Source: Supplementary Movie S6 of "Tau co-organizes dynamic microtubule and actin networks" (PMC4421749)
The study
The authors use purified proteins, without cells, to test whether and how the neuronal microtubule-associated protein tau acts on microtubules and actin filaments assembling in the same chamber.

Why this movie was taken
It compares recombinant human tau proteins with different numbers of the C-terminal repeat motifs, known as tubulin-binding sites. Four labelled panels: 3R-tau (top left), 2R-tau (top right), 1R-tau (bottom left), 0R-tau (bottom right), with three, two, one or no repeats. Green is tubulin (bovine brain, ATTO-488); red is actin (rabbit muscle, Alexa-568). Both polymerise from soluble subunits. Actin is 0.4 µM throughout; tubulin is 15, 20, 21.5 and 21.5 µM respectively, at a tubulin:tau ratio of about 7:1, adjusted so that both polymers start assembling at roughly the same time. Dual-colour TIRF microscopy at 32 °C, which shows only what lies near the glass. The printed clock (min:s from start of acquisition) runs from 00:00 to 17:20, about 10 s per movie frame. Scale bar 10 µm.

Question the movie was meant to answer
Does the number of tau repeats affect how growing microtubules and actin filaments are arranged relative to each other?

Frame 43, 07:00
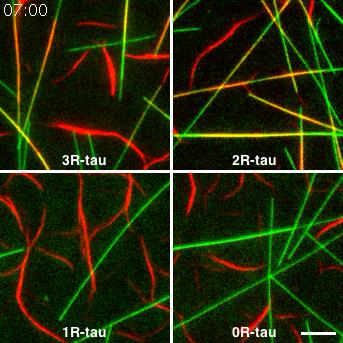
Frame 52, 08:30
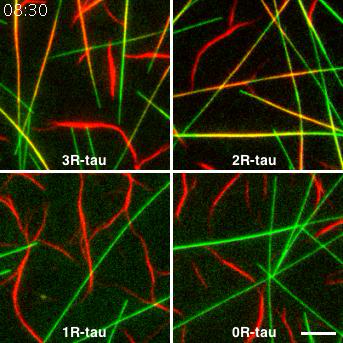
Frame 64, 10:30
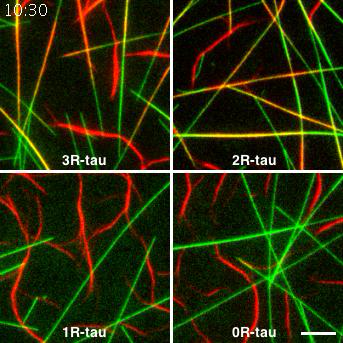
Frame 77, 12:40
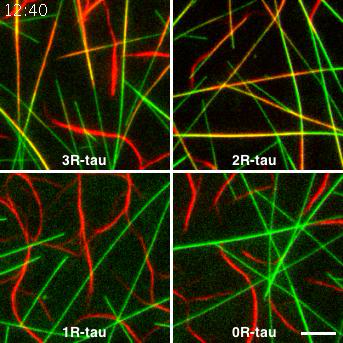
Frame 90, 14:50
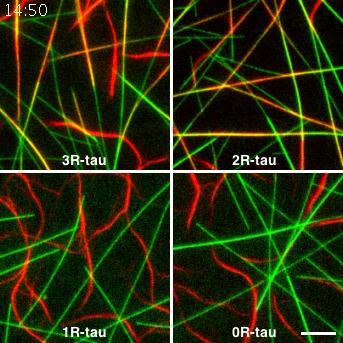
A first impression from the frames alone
A microtubule appears against a curved actin bundle, bows with it, springs straight, then pulls the bundle straight. Frames: by 09:50 a very short microtubule lies at the bend of a long-standing curved actin bundle. At 10:20 it is visibly bowed parallel to the bundle. By 10:50 it is a nearly straight chord with a gap to the actin, and by about 11:50 most of the overlapping actin has moved onto it. Knowledge: a microtubule is much stiffer than an actin filament, so bending one only a few micrometres long takes considerable force, and a short one resists more strongly. Inference: tau links may have held the young microtubule on the actin until its stored bending energy broke some of them, after which actin re-zipped along the straight lattice. Mechanical dominance would then pass from actin to microtubule during growth. The microtubule may also have been nucleated or captured at the bundle. The frames cannot separate these, but guidance, release and re-zippering in one pair is more than simple co-alignment.

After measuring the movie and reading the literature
Young microtubule, bent away from actin, straightens it
In one event, a young, slightly curved microtubule appears beside a curved actin bundle, straightens as it grows, and then part of the bundle moves onto it within about 20 seconds; the microtubule was bowed away from the actin rather than along it, so nothing shows that the actin had bent it.

What could not be tested comes first: this is one event at 10-s sampling, the cause of the microtubule's curvature cannot be isolated, and tau's role in this pair is assumed from the paper's comparison of constructs.

The event is real. In the 2R-tau panel a faint tubulin dot appears at frame 59, about 3.5 um from a long-standing curved actin bundle, is a 3 um rod at frame 60, and reaches about 9 um by frame 66. It is curved in five consecutive frames and nearly straight from frame 65. Straight control pieces give a median sagitta of only 0.04-0.08 um, but their tail reaches event-size values where microtubules cross, so the case rests on the run of five frames, not on any one.

The first reader saw a bow parallel to the actin. In 5 of 5 frames it is away from the actin, and at frames 64-65 the actin is clearly bent the other way. The rod also swings through about 50 degrees. A microtubule held along the bundle would do neither, so the proposed storage and sudden release of bending energy is not supported.

Young microtubules can be curved with no visible actin. One in S5 4R-tau goes from sag/L 0.093 at 4.3 um to 0.003 at 11.9 um, and another in this 2R panel straightens over frames 40-45. Yet most are not bent: 3 of 13 in 4R, 5 of 15 in deltaN, 0 of 3 tracked in S6 2R. Nor is it tau-specific: 0 of 19 without tau but 10 of 34 with fascin. My earlier suggestion of a tau link is withdrawn. End-pinned buckling, and partial entry into the TIRF field (upper end jumps 4.6 um in one frame), remain open.

The last step is sound for this one event. After the microtubule is straight and its upper end meets the bundle, actin moves onto it: mid-overlap offset falls from 6 px to 0 between frames 70 and 72, against a mean of 4-6 px before. The lower bend keeps about 1.0-1.3 um of offset, so straightening is partial. That stiffness decides the outcome is inference.

The source paper already reports this step, in text, Fig 2c and Movie S4b, and reports bundles deforming microtubules in Fig 2d,e and S4c. Gas2L1 gives similar zippering. What is left is the opposite-sign bow, seen once: an ordinary finding with a corrected detail.

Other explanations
1. Held bent along actin by tau, then springs free (first reader): about 5%. For: the curve disappears between f64 and f65. Against: bow away from the bundle in 5 of 5 frames, gap, swinging angle.

2. End-pinned buckling, or bending by contact at the ends: about 15%. For: sign is right, ends close to actin at f64, and most actin-free young microtubules are straight. Against: lower end about 2.9 um from the bundle at f63 while strongly bowed, and the bow exists from 3 um length.

3. Older microtubule entering the TIRF plane as the whole account: about 15%. For: upper end jumps 16 px (4.6 um) in one frame, f66 to f67, against about 1.1 um per frame for the fastest neighbour. Against: about 6 um/min over f60-66 is within reach of two growing ends, judging from neighbours (1.9 and 6.5 um/min). Unresolved: these rates exceed the paper's 1.28 um/min, measured with 4R-tau at a lower tubulin concentration.

4. Blur, codec or fit error: about 5%. For: noise tail in a check. Against: 100 ms exposure, five consecutive frames, neighbours straight.

5. Nucleation on actin: not testable from one event; first dot about 3.5 um away, mildly against.

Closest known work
Nearest: PMC4421749 (the source, opened) - same growing microtubule straightening and zippering of actin; its bent microtubules follow the actin, here the bow is away. What is left as new is only that detail, n = 1.
- PMC6831992 (Gas2L1; opened, passages): actin lands and zippers along a growing microtubule; cites the same for an engineered cytolinker. Different linker, no curved young microtubule in the passages.
- PMC12402178 (anillin; opened, passages): crosslinking zips microtubules together. No actin straightening in the passages.
- PMC10011731 (CLASP2; opened, passages): F-actin landing on microtubules.
- PMC8287809 (microtubule rigidity; opened, passages): warns that short microtubules give overestimated bending, and cites length-dependent persistence length.
- PMC5719408 (tau linking actin and microtubules): abstract opening only, a check.

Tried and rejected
- Microtubule copies the actin bend: rejected, opposite sign.
- Tau-specific curvature: my first measurement-level percentages (16% and 39% with tau, 0% and 4% without) suggested it; counting microtubules instead removed it (fascin 10 of 34). Withdrawn.
- Growth alone explains all lengthening: fits to f66, fails at f66-67.
- Noise floor from straight pieces: low median but a large tail, so single-frame sagitta is not used as proof.
- The gap column of a check was unreliable and replaced in a check, where upper-end distances remain unreliable.
- 1R and 0R as controls: no usable tracks.
- Literature on short curved microtubules: nothing matching, weak because only titles and abstracts are searched.

